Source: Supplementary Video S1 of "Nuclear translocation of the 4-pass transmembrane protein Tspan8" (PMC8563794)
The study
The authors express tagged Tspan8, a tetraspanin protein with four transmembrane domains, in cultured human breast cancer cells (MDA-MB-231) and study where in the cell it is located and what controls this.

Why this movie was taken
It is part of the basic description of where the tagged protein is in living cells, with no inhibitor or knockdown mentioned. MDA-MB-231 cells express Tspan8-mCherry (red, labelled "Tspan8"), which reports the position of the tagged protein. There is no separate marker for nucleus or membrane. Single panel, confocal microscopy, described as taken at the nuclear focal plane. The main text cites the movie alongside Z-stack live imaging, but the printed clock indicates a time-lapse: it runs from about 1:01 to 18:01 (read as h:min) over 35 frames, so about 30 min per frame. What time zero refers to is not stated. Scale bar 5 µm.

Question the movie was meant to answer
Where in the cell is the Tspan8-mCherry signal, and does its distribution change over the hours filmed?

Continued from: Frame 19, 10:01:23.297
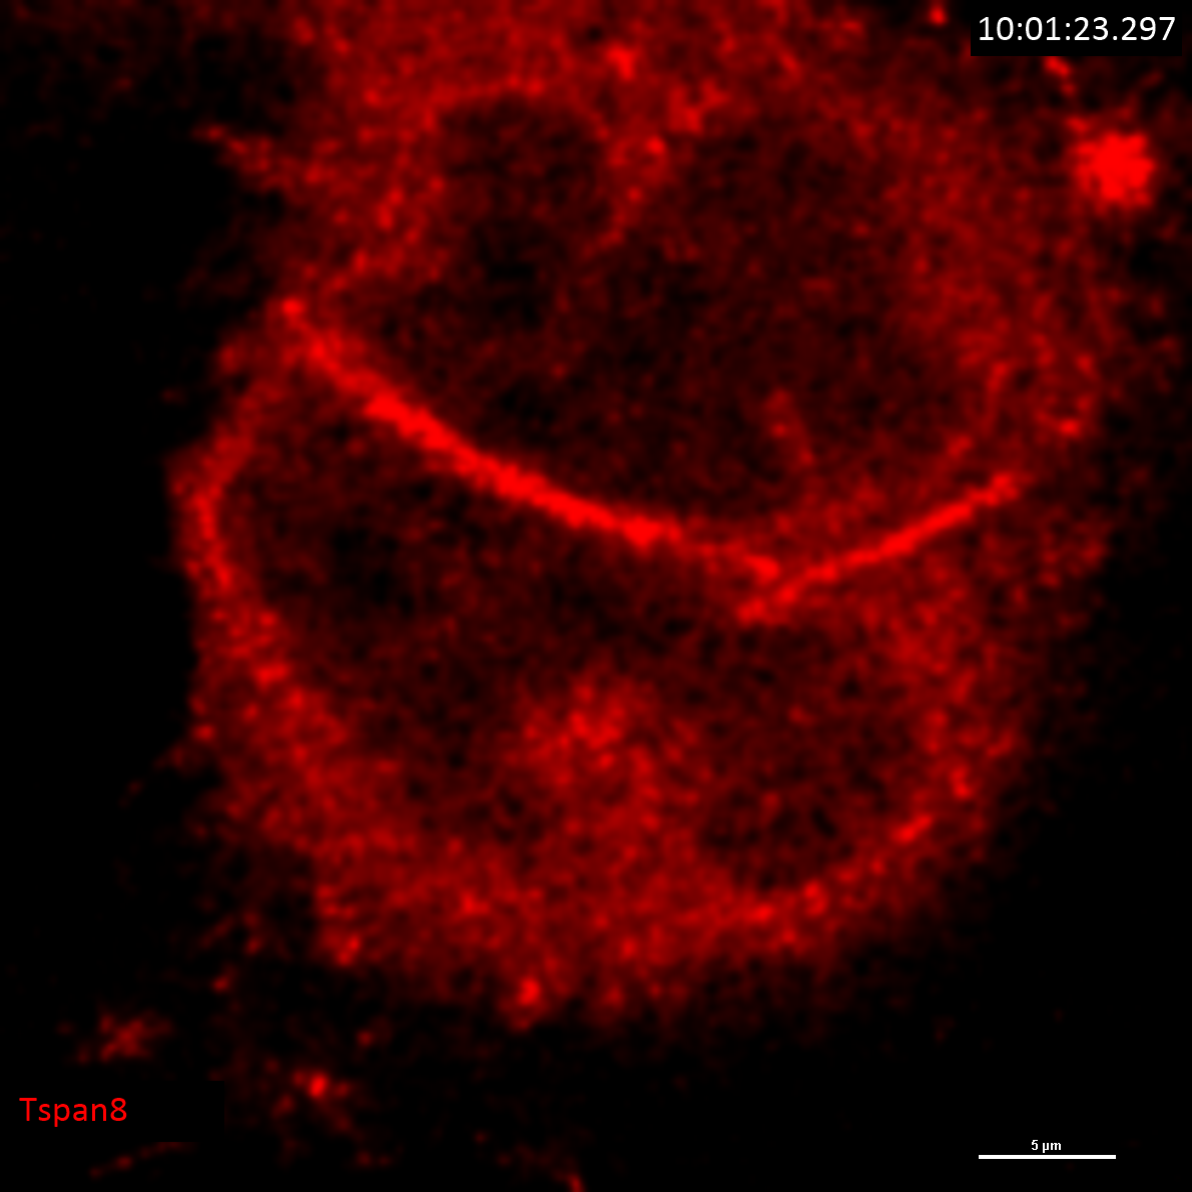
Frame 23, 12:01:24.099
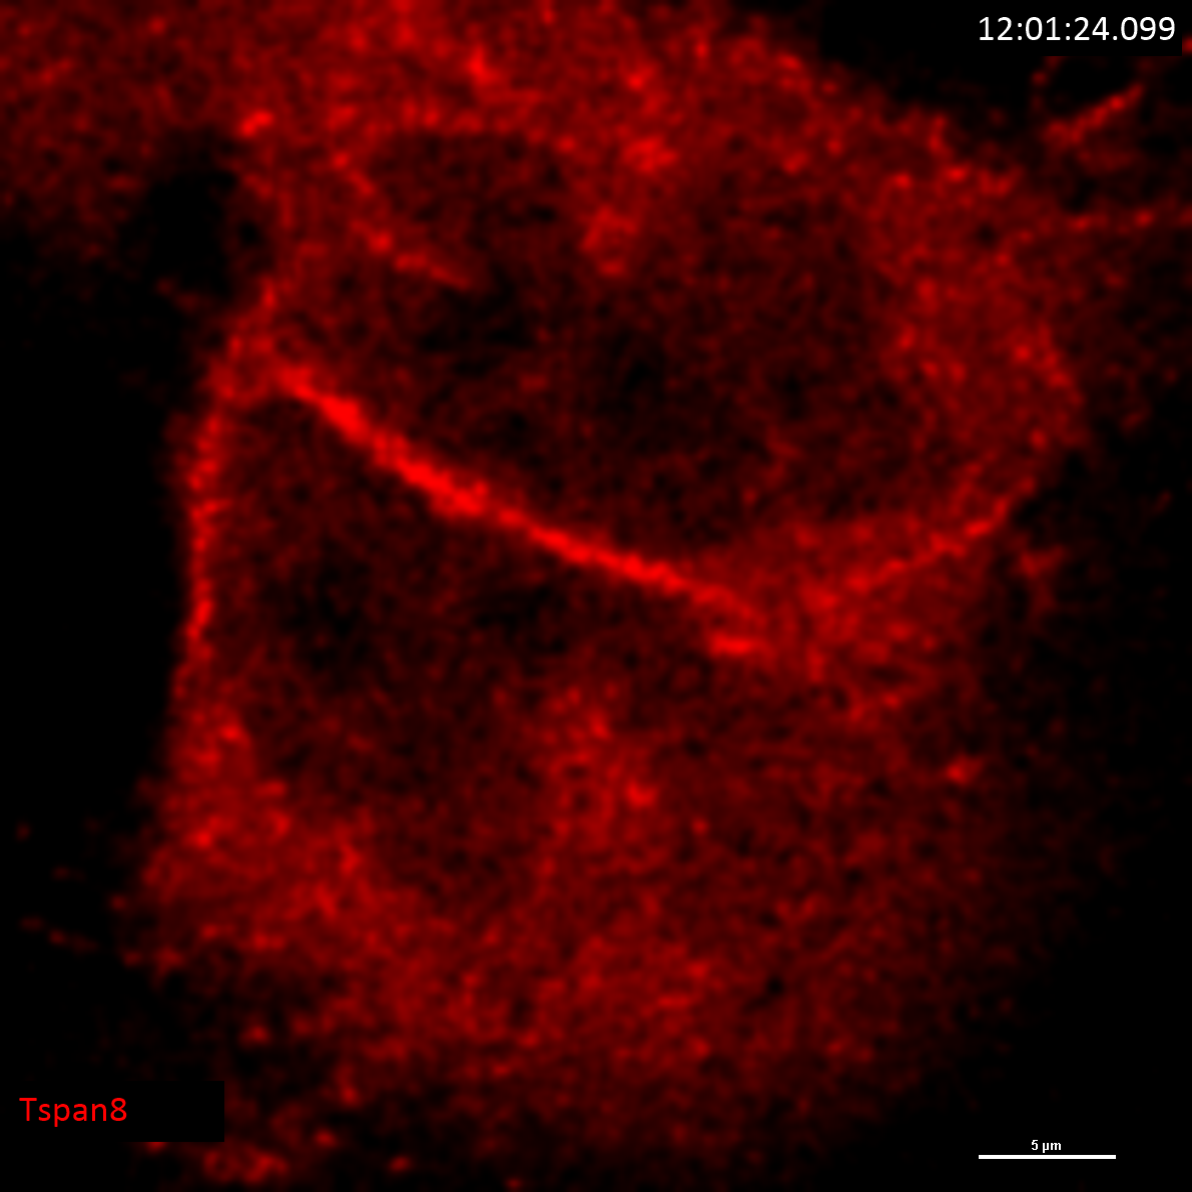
The lower cell spreads and flattens while its nucleus loses a lobe from this optical section. The lobe farther from the straightening cell edge is still outlined by Tspan8 at 10:31, but fills with haze from 11:01 and has no clear rim by 12:01. The dividing line stays sharp, so the nucleus has probably tilted, slid or changed shape, bringing overlying ER into the plane.

The other lobe remains darker than the cytoplasm but is not empty. Its diffuse signal, like that in the upper nucleus, holds near the level reached by 10:01, and the dark patches in each nucleus stay three to five times or so dimmer than the widest parts of it. Some Tspan8-mCherry in the nucleoplasm therefore remains likely, separate from the ER-like haze over the lost lobe.

The two-cell reading gains support: one end of the line now continues into the upper cell's curved outer contour, while a Tspan8-containing cytoplasmic wedge separates that contour from the upper nucleus.

A partition re-enters the upper nucleus from 10:31 and ends as a free-tipped strand by 12:01. The earlier fold had probably only left the section, though a new infolding is possible. Beyond this flank, Tspan8-positive material, probably a neighbour's lamella, moves in and nearly encloses a gap.

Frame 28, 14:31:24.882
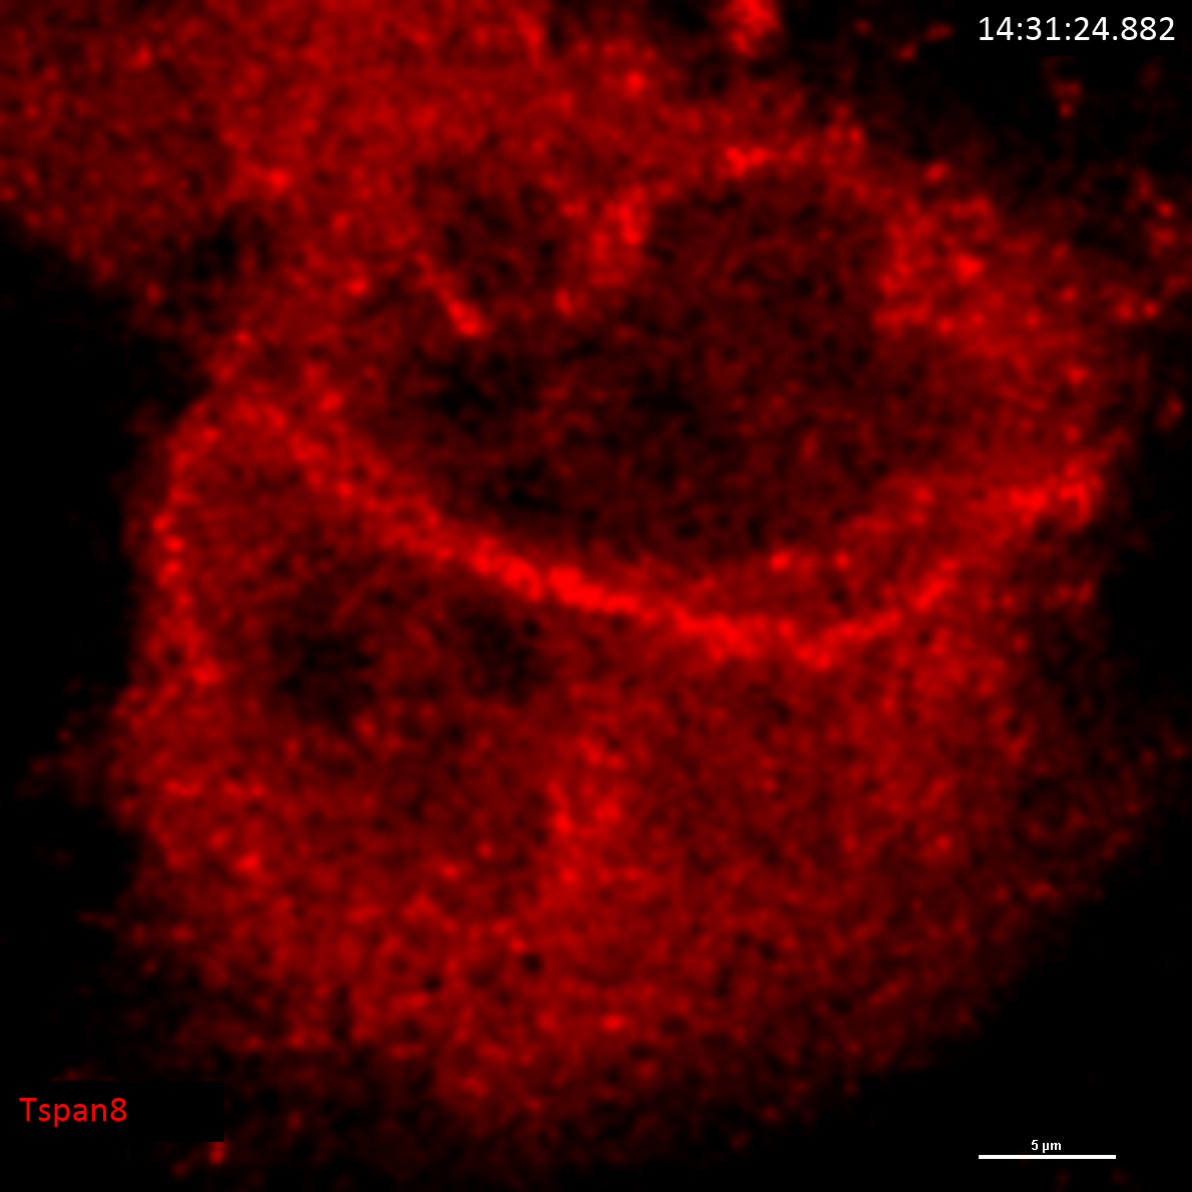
The border between the two cells becomes one continuous arc, bowed into the lower cell. At 12:01 its two segments still met at an offset. By 14:01 the Tspan8 line runs smoothly into the upper cell's outer contour, and by 14:31 a wedge of cytoplasm separates much of it from the upper nucleus. This strengthens the two-cell reading. The arc's free-edge end broadens at 14:31, as a tilting contact would.

In the lower nucleus, rising haze surrounds the same two dark patches, the larger nearly 4 µm across and the smaller nearly 3 µm. They have kept a steady spacing for hours, as nucleoli would. The upper nucleus also keeps its dark patches, a third being distinct by 13:01, within a signal now about half that of the adjacent cytoplasm. Tspan8-mCherry in the nucleoplasm explains this well. In the lower nucleus, whose rim is fading, overlying ER probably contributes too. Without a nuclear marker or Z-series, the shares cannot be separated.

The upper nucleus keeps its outer notch, while the opposing fold blunts, then returns as a short strand. The two nearly enclose a lobe, probably as persistent infoldings move through the section. Beyond this flank, Tspan8-positive material largely fills the gap by 14:31.

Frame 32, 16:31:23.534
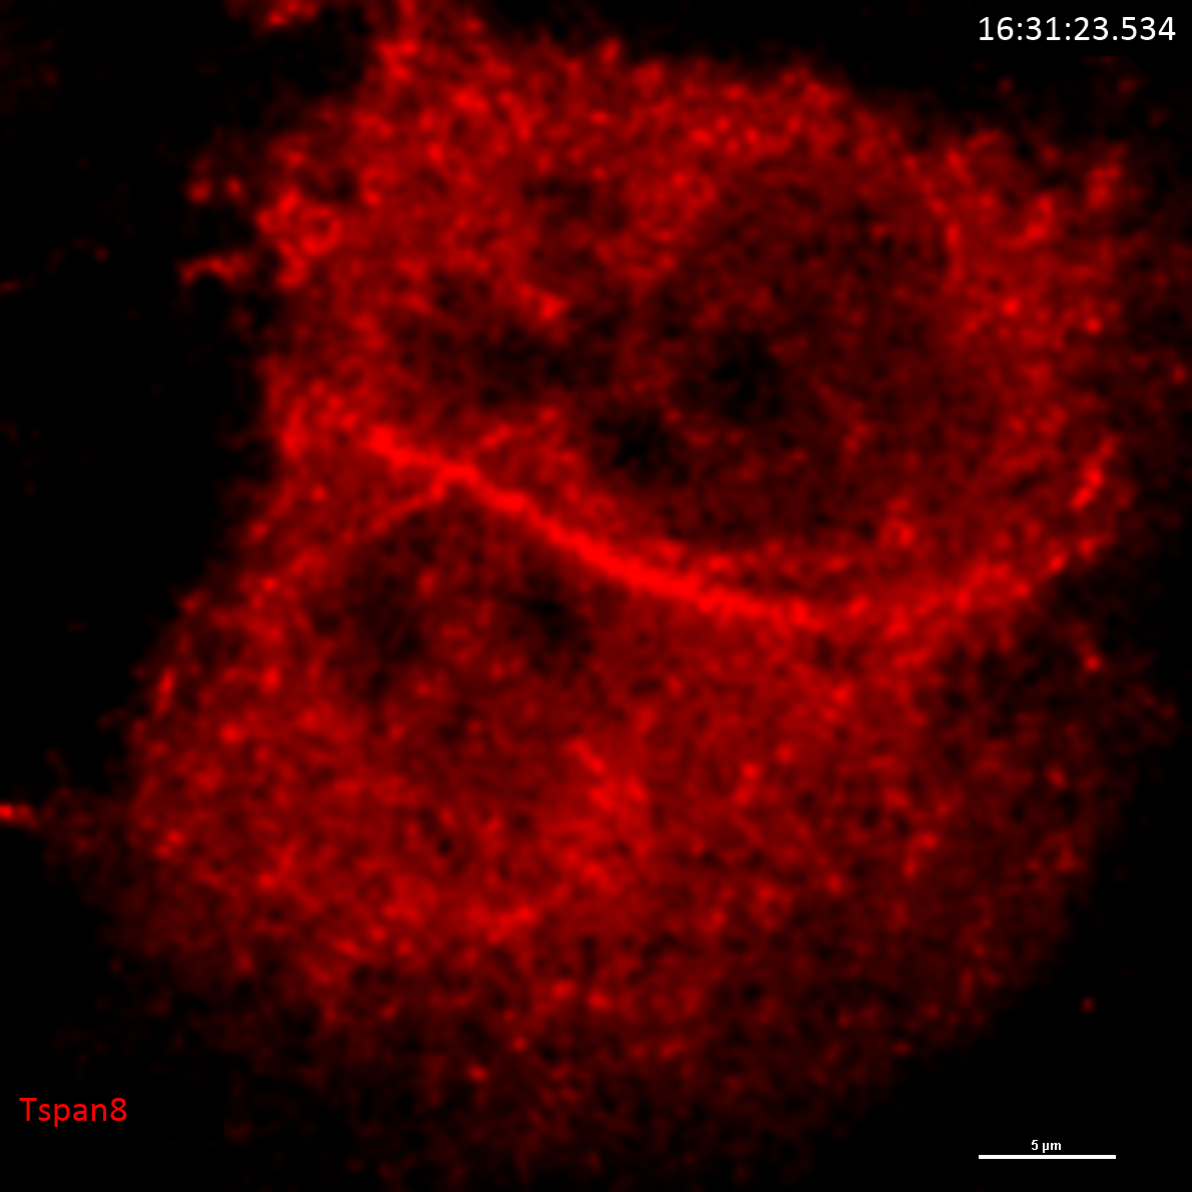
The neighbouring cell pulls away from the upper cell. Its Tspan8-positive lamella still covers that flank at 15:31, although the gap has reopened at 15:01. By 16:01 it is gone, leaving a ragged edge with short strands, probably retraction fibres or remnants of broken contacts. The pair's own border persists as a sharp line, so their adhesion is probably firmer.

By 16:31 a thin Tspan8 line splits from that border and follows the lower nucleus, leaving a cytoplasmic wedge between them. This fits a nuclear envelope or perinuclear ER diverging from the cell contact. In the upper nucleus, the old side lobe closes off at 15:01, then blurs, while an inward stub on the contact side is clear at 16:01 and broadens afterwards, probably another fold.

The lower nucleus's two dark patches shift 2–3 µm together, staying about 6 µm apart, and the upper nucleus's long-lived patches move a similar way, their outlines clearer by 16:31. Patches that travel with their nucleus are probably nucleoli, which supports a weak Tspan8-mCherry signal in the nucleoplasm around them. The upper nucleus's signal has levelled off at about half that of the cytoplasm. The lower interior nearly matches its cytoplasm, so out-of-focus membrane probably contributes there.

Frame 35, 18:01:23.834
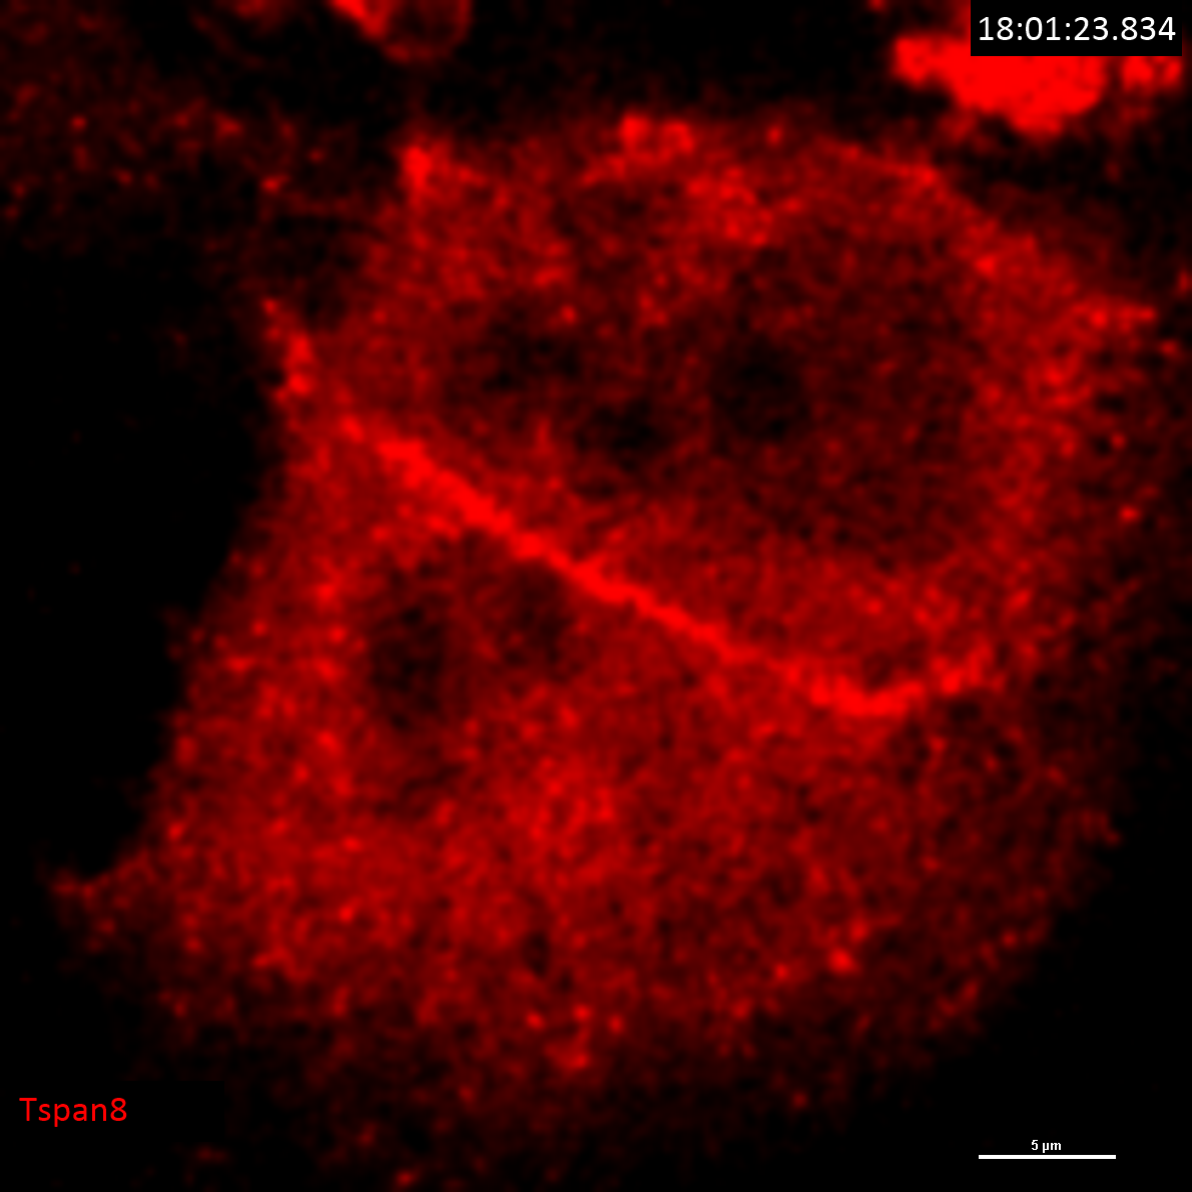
The upper cell draws in its free flank, unevenly: by 18:01 it has lost about 5 µm at the corner the neighbour left and only 1–2 µm along the rest. Meanwhile the border it shares with the lower cell advances about 1–2.5 µm into the lower cell. That border straightens from an arc into a taut line with a kink near its far end, probably because cortical tension is now better balanced along it. It remains the most continuous Tspan8 structure in the pair. The lower cell's free edge becomes concave between the border's end and a pointed corner, as in a contractile cell pinned at adhesions.

The cytoplasm between border and upper nucleus widens from about 3 to 5 µm, which again favours two cells. Three dark patches persist in the upper nucleus, including one toward the old side lobe, supporting nucleoli within a single lobed nucleus. The signal around them stays near half that of the cytoplasm. Some Tspan8-mCherry, or freed mCherry, is therefore probably nucleoplasmic, although both nuclear rims blur and out-of-focus membrane could still add to it.

A very bright neighbour appears at this flank at 18:01, too late to explain the retraction on its own. Tspan8 ends mainly in the cytoplasm and at the cell contact, with a weaker nuclear share.

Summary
Tspan8 is a membrane-spanning protein, so its signal mainly maps the membranes that make, carry and hold it. At 1:01 the tagged protein forms crisp rims around nuclei, a cytoplasmic meshwork and an edge line, while the nuclear interiors are almost empty. The main change is that those interiors fill gradually with a weak, diffuse signal. In the upper nucleus it rises from about 2% of the adjacent cytoplasm to about a third by 7:01–8:01 and about half from 12:01 on. Meanwhile the cytoplasm changes far less. Nucleolus-like patches stay dark within it from about 4:31. The nuclei are lobed and infolded: a Tspan8-lined strand enters the upper one, and the lower one's wedge narrows to a stalked knob by 5:31. Between 8:01 and 12:01 the lower cell extends and withdraws a protrusion, then spreads. The layer between the nuclei sharpens into a line, most likely the contact between two cells, which bows by 14:31 and straightens by 18:01. A neighbour's lamella detaches around 16:01. The nuclear rims lose definition as spreading and flattening probably bring different membranes into the section.

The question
The movie answers partly. Tspan8-mCherry lies mainly in the cytoplasm, around the nuclei and at the cell border throughout. Its distribution does change: distinct perinuclear rims at 1:01 and 5:31 give way to a strong contact line at 10:01 and a more even cytoplasmic signal at 14:31 and 18:01. The nuclear interiors go from nearly black to clearly positive, steadily over the first eight or so hours and then levelling off. The lasting dark patches suggest the signal is in the nucleoplasm. A nuclear pool of Tspan8 has been reported in several cancer cell types, where it can act with transcription factors (PMC10814125). There is no wholesale relocation. One section, without nuclear or membrane markers, cannot exclude freed mCherry or a contribution from overlying membrane, which is probably large in the lower nucleus late on. Rising expression could supply the protein, and the near-black start makes the earliest ratios uncertain.

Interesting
1. Dark patches persist for about 13 hours in the upper nucleus and 10 in the lower, and in the upper they hold roughly 15–45% of the surrounding signal. They are probably nucleoli excluding nucleoplasmic Tspan8 or freed mCherry; confidence moderate. A DNA stain, a nucleolar marker and Z-stacks would test location, with nuclear-to-cytoplasmic ratios over time; blotting nuclear fractions would check that the fusion is intact.

2. The knob and the upper nucleus's strand or spot last for hours, so they are probably stable envelope infoldings; confidence moderate. In other cells, such infoldings can contain late endosomes that bring membrane proteins such as the tetraspanin CD9 toward the nucleoplasm (PMC5362417). Nothing here shows delivery, although the nuclear signal rises while these folds are present. Lamin and Rab7 markers or correlative electron microscopy would identify their contents.

3. The border is the pair's most continuous Tspan8 structure from about 10:01 and outlasts the neighbour's contact. It is at most about twice as bright as a single free edge, so two membranes adding their signals would suffice; confidence in a cell contact is fairly high, in enrichment low. Normalising Tspan8 to a membrane dye in mixed labelled and unlabelled cells, then depleting Tspan8, would test this.

